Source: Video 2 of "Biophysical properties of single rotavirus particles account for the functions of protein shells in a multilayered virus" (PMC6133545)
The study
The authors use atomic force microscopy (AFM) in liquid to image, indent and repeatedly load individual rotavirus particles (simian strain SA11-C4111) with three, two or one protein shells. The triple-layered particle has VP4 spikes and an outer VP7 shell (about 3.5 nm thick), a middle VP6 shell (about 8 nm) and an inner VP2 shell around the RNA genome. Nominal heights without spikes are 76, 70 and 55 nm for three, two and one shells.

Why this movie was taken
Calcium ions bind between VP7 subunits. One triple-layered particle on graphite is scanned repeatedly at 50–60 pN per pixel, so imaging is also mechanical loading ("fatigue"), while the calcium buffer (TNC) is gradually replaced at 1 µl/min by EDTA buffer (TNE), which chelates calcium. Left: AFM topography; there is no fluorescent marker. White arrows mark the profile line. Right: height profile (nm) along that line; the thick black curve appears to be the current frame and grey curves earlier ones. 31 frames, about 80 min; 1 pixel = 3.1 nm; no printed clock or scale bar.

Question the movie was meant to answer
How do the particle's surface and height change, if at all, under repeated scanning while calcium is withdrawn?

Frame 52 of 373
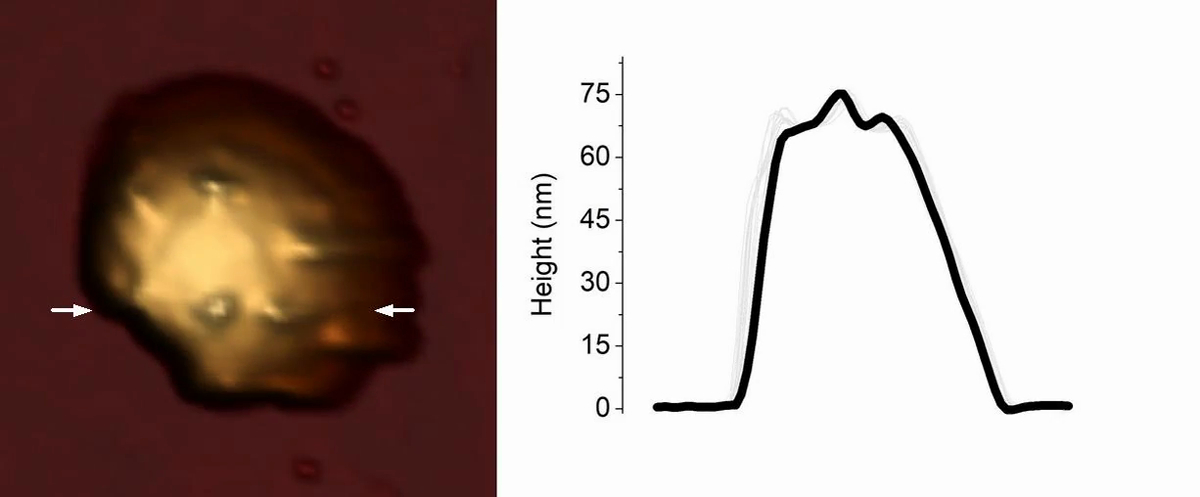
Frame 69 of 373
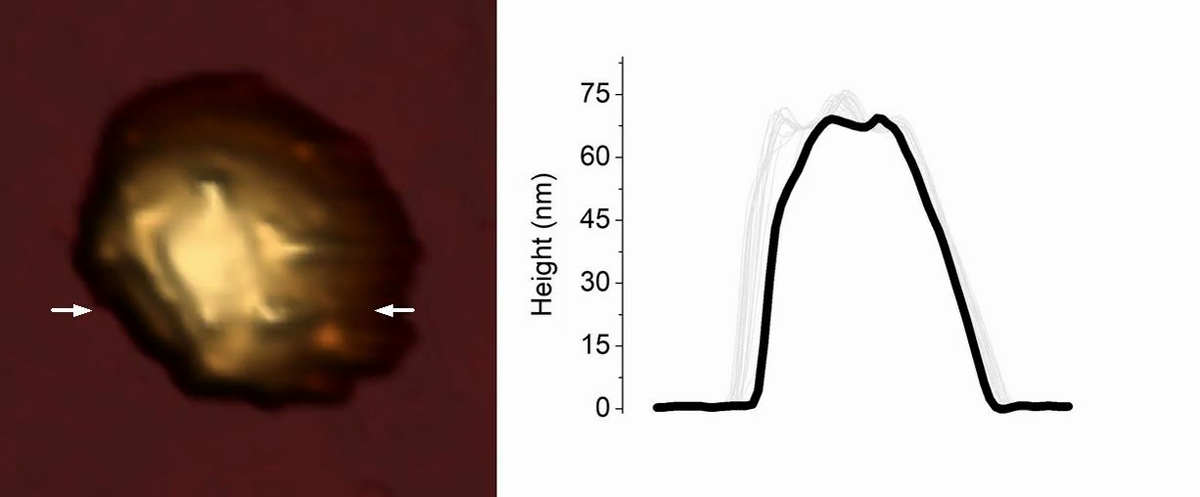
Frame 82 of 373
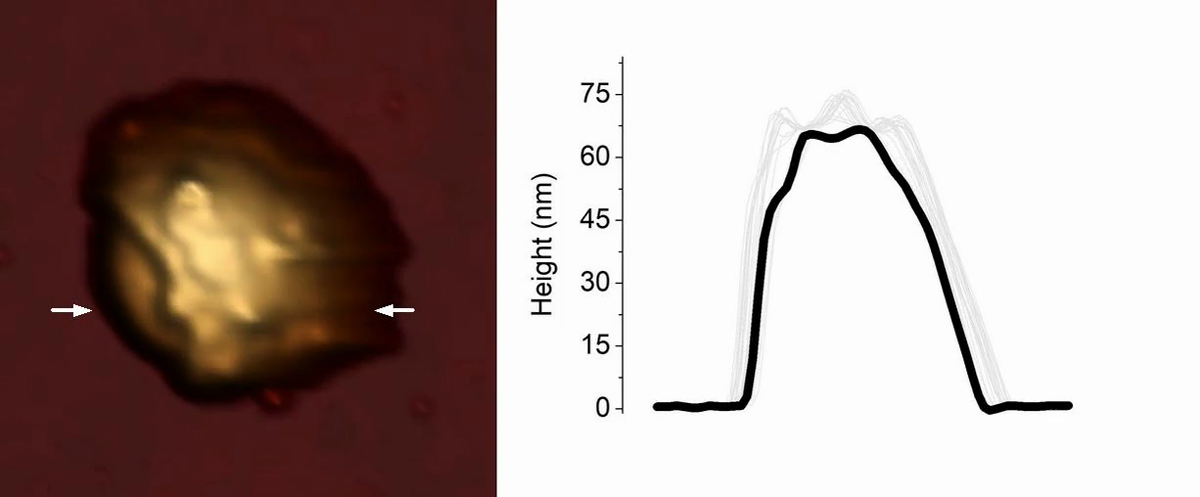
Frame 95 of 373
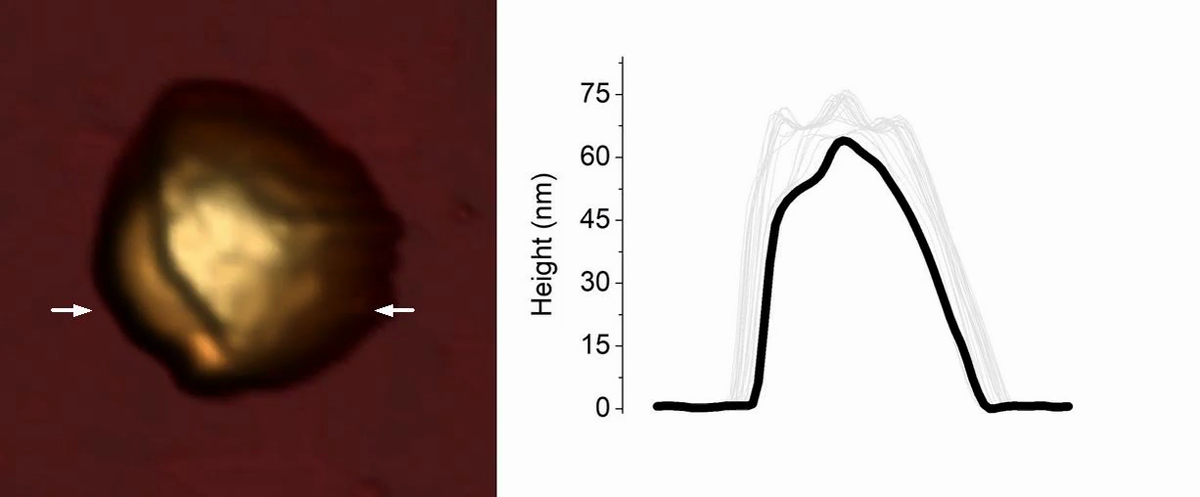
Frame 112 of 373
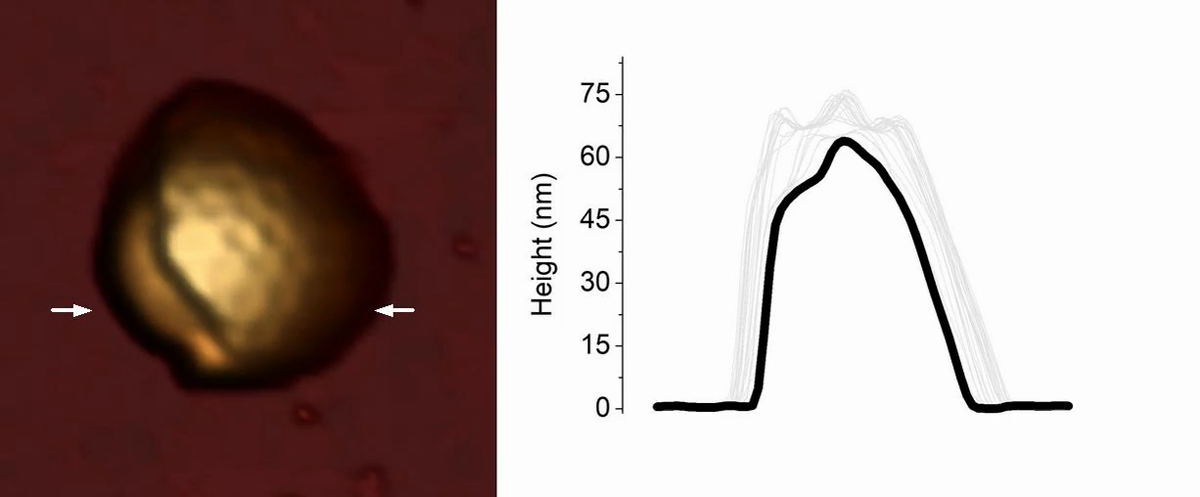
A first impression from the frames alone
A second, shallower boundary crosses the cap ahead of the deep edge. Seen: in frames 69–75 a ridge and groove run roughly parallel to the collapsed flank. In frames 79–86 curved or angular lines divide the cap into lobes well inside the deep edge, and by frame 95 most are gone. Meanwhile the dip between the profile peaks falls from about 67 to 64.5 nm and the peak ends near 64 nm. Inference: this may be a VP7 border retreating over VP6, separate from the deeper VP6 border on VP2, giving two fronts and a staircase. The notes treat the cap's height loss as overall smoothing rather than a moving border. Tip artefacts or loose protein could also draw such lines.

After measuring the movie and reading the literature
Virus's outer shell peels off in patches
In one rotavirus particle filmed while calcium was removed, the upper surface lost height in large patches, first beside a breach and about five scans later on the far side, most likely because the outermost protein coat was peeling away.

A rotavirus particle carries three nested coats, and calcium holds the outermost, VP7, together. The movie follows one particle under a scanning tip while calcium is drawn away. The first reader suspected that a second, shallower border crossed its upper surface. In this one particle there is such a line; that it is the VP7 edge is likely but not proven. The decisive check, comparing trace and retrace images, cannot be run on this file, and no second calcium-depleted particle was filmed.

The file is 29 scans shown three times. Colour encodes height once each scan is calibrated on its own printed profile, to about 1.6 nm.

The line is visible in scans 17-21, and together with the deep edge in scans 19-21. The surface rises by about 4 nm across it: fitted in two scans, read from plots in three. Undamaged early scans can mimic up to 3.8 nm, so timing is the stronger test. The cap falls first beside the breach, in scan 19, and last on the far side, in scan 24. The near-minus-far height difference averages 3.1 nm before, drops below all earlier values in four of the five scans 19-23, and returns to 2.9 nm afterwards. Uniform settling or colour rescaling would not do that. A lattice spaced about 13 nm then appears and the apex ends at 68-70 nm, near the two-shell height.

Several measurements do not fit neatly. The median fall is 5.1 nm, not the 3.5 nm of VP7, while the relative near/far fall is only 2.6 nm. The near side rebounds 3 nm in scans 20-21 before falling again, and scan 22 does not stand out. The deep step reaches 11-14 nm, above the 8 nm of VP6. Some settling, redeposited protein or tilting probably adds to coat loss.

Calcium controls fit: two of two undented three-shell particles hold their height, and a particle without VP7 shows one deep border.

The paper already reports the main event: neat VP7 detachment before the spikes go, with steps near VP7 thickness. What I did not find is its spatial course. Its circle on scan 19 encloses the deep edge, beside a terrace already at or near its final height at two of three sampled points, though one fluctuates later. So VP6 may have been locally absent while VP7 still covered the far side.

This is a modest refinement of a published result, from one particle. What causes the order (breach, calcium or tip force) is untested.

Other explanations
1. Tip change or scan artefact (about 7%). Against: lines are oblique to the scan streaks, recur on the same side in 5 scans, and the near-far difference shifts for scans 19-23 and then returns. Not excluded by trace/retrace, which is unavailable.
2. Whole-particle settling or smoothing (about 8% as sole cause; likely contributes). For: the near third falls again at scan 23 and the total drop exceeds VP7 thickness. Against: the near-far difference changes in time, which uniform settling cannot do.
3. Loose or redeposited protein (about 5%; may explain lobes and the 3 nm rebound in scans 20-21).
4. Buckling or tilting of a still complete coat beside the breach (about 5%). For: rebound; 11-14 nm late deep step. Against: the far side later falls too and the near-far difference returns to its original value.
5. Colour rescaling between scans (scale 1.04 to 0.93). Corrected with each scan's profile; the printed profile falls by itself. A scale error acts on both sides together.

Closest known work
Nearest: PMC6133545 (source, opened): same particle; VP7 loss as a step of about 4 nm, then VP6 peeling. Left as new: only the spatial order on this one particle (near the breach first, far side about five scans later) and the probable overlap of the two losses.
PMC10458742 (passages read): restates that fatigue in EDTA live-images rapid VP7 disassembly, and that VP6 is removed rapidly from DLP or partially disassembled TLP; no spatial course in the passages read.
PMC6258952 (passages read): in cells, calcium loss precedes VP7 loss; no position on the particle in the passages read.
PMC13031453 (passages read): fatigue review; TMV rifts that grow; no rotavirus uncoating in the passages found.
PMC3595926 (abstract only): stepwise adenovirus dismantling by fatigue; same kind of event, other virus.

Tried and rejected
Brightness as height: rejected, it mixes in shading. One global colour calibration: rejected, bias up to 3 nm. Fourth-order calibration: absurd heights. Step fits in scans 19-21: discarded, contaminated by the deep edge; the brightness trace there used the wrong axis. First registration run gave no output, repeated as a check. Lattice spacing as a protein identifier: rejected. Outer-rim changes in difference maps: ignored, dominated by drift. My earlier statement that heights do not return after the line passes was wrong: the near third rebounds 3 nm in scans 20-21.

